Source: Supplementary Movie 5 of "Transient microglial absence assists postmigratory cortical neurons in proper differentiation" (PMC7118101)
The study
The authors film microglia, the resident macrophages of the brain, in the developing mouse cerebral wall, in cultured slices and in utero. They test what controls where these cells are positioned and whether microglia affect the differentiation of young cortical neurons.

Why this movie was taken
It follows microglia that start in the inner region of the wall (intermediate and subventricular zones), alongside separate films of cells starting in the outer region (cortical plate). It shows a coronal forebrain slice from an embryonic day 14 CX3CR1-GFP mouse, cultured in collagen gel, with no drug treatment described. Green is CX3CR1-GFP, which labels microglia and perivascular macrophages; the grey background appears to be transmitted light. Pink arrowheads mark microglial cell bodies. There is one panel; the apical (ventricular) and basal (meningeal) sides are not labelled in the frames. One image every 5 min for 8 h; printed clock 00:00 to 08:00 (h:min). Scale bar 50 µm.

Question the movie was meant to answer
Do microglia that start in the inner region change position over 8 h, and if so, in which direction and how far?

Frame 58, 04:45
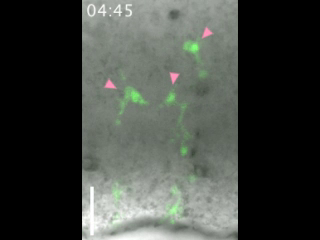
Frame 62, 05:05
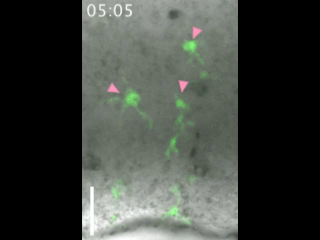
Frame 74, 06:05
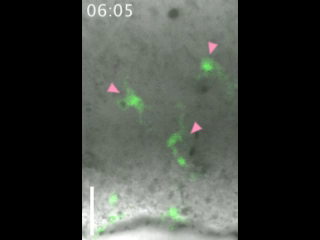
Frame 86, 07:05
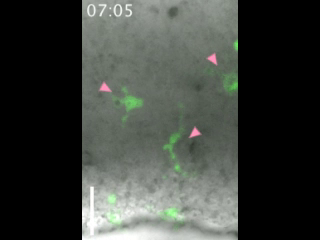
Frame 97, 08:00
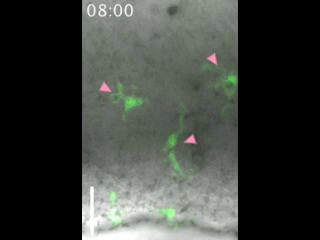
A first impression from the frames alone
One microglia closes two arms into a ring within about 5 min and holds the enclosed body for nearly 3 h. Seen: two arms open at 05:10, close into a GFP rim by 05:15, and the enclosed patch becomes a dark body by 05:30-05:40. The body lies farther from the soma by 07:05, and the rim is still distinct at 08:00. Known: embryonic microglia engulf dying cells and progenitors, and digestion would usually shrink the cargo. Inference: this is probably phagocytosis, but cargo that darkens, does not visibly shrink and sits outward on a process looks more like stalled capture or a gripped neighbour than simple clearance. A macropinosome or an out-of-plane gap between processes remains possible. The question about migration does not anticipate this event.

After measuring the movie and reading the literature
A brain immune cell appears to swallow a neighbour
In a slice of embryonic mouse brain, one microglial cell closes two arms around a pale round body within about five minutes; the body then looks darker, the green rim around it tightens, and it is still there nearly three hours later.

This movie cannot show engulfment directly: it has no death, membrane or lysosome marker and no z-stack. What follows rests on one event measured in full, in one of three marked cells.

Microglia clear dying cells and some progenitors in the embryonic cortex. At 05:05 a faint arm lies beside a pale disc about 10 µm across. At 05:10 two arms flank it, open outwards; at 05:15 the rim is complete in every direction tested. The five-minute closure is real in the displayed image. At 05:25 the enclosed body turns abruptly dark. The step is 7 grey levels; none of 224 changes in other dark spots exceeded 5.2, and background texture was unchanged. That excludes a global focus change, but not the body itself being drawn into focus.

The first reader's statement that the cargo does not shrink is not supported. The rim tightens from about 10 µm at closure to 6-8 µm, and the core's equivalent diameter falls from about 6 to 4.8 µm. These changes are near the file's resolution, and core FWHM does not fall steadily. The body lies 15-17 µm from the soma late, against about 9-12 µm after closure, but moved only about 6 µm. Its fading in the last hour means little, because control spots fade too. The rim is not demonstrably closed after 05:50 in single frames, though averages show it again at 07:10-08:00.

A second marked cell forms a ring around a darkening body at 07:15-07:55, without a matched control. Ring-shaped microglia appear in two of five other movies, where enclosure of a dark body was not measured.

The source paper treats phagocytosis as background and scores migration. Figure 2a seems to come from this slice but crops this cell out. The supplementary figure pages were searched as text only. The nearest study I opened filmed and counted phagocytic cups in embryonic mouse hypothalamic slices (PMC8894877). Zebrafish microglia close cups at branch tips or somata (PMC9674339), form 10 µm phagosome-like structures and stay about four hours (PMC4553390). Holding cargo for under three hours is unremarkable.

I conclude that ordinary phagocytosis is about 80% likely. Closure, darkening and a tightening rim are seen; sealing, death and digestion are not tested. What remains open is the order: pale when enclosed, dark afterwards. Engulfment of a cell not yet visibly dying would fit, but so would a shift into focus or early apoptosis.

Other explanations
(1) Stalled capture or a gripped living neighbour: about 10%. For: the body ends as far from the soma as before closure (16.9 µm); digestion is not shown. Against: rim and core get somewhat smaller, and under 3 h of holding is not unusual: zebrafish microglia stay about 251 min at a cleared neuron (PMC4553390).
(2) Overlapping processes with an out-of-plane gap, over an unrelated dark spot: about 7%. For: 15-23 spots below -8 per frame; rim not closed in many later frames. Against: rim and core stay co-centred in averages and shift together.
(3) Macropinosome or fluid vacuole: about 3%. Against: a pale disc precedes closure and the contents become darker than tissue.
(4) Artefact in the darkening only: global focus or brightness is excluded at that step. A local z-shift of the captured body into focus is not excluded and would explain the jump without cell death.

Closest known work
Nearest opened: PMC8894877: live imaging of E15.5 mouse hypothalamic slices, microglial phagocytic cups counted over 5 h, controls included. Same: embryonic mouse slice, cups seen live. Differs: hypothalamus, BPA study; fate of each cargo not seen in the passages read.
PMC9674339 (opened): zebrafish microglia make about 10 contacts per hour with apoptotic cells, almost 60% of cups close, at branch tips or soma; closure can be read from microglial membrane alone. Differs: zebrafish, labelled dead cargo.
PMC4553390 (opened): zebrafish spinal microglia engulf an ablated neuron in about 27 min, form phagosome-like structures of 10 µm, stay about 251 min. Differs: laser-killed neuron.
PMC6325556 (opened, passages): cites Cunningham 2013 and Barger 2018 for microglial elimination of Tbr2+ progenitors (those two not opened).
PMC3481398 and PMC9205596 (search abstracts only): phagoptosis of neurons in culture, and of live germ cell progenitors in fly testis before DNA fragmentation.
Left as new: only the pale-then-dark order in this tissue, from 1 controlled and 1 uncontrolled event.

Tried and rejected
Ray-cast closure in single frames after about 05:50: recentring wandered and soma glow merged with the rim, so it shows neither opening nor closing; averages centred on the dark core were used instead. Phase-correlation script in a check failed and was rerun in a check. Rim completeness against background is uninformative, since soma glow passes everywhere. Dark spots near y 107-108, x 121 in frames 54-57 could not be linked to the target; back-tracing before frame 62 is unreliable, so when the target arrived is unknown. Late fading as a sign of digestion: rejected, because control spots fade too. A bilobed GFP fragment left by this cell at about 01:10 and met again by 04:35 is a different event.

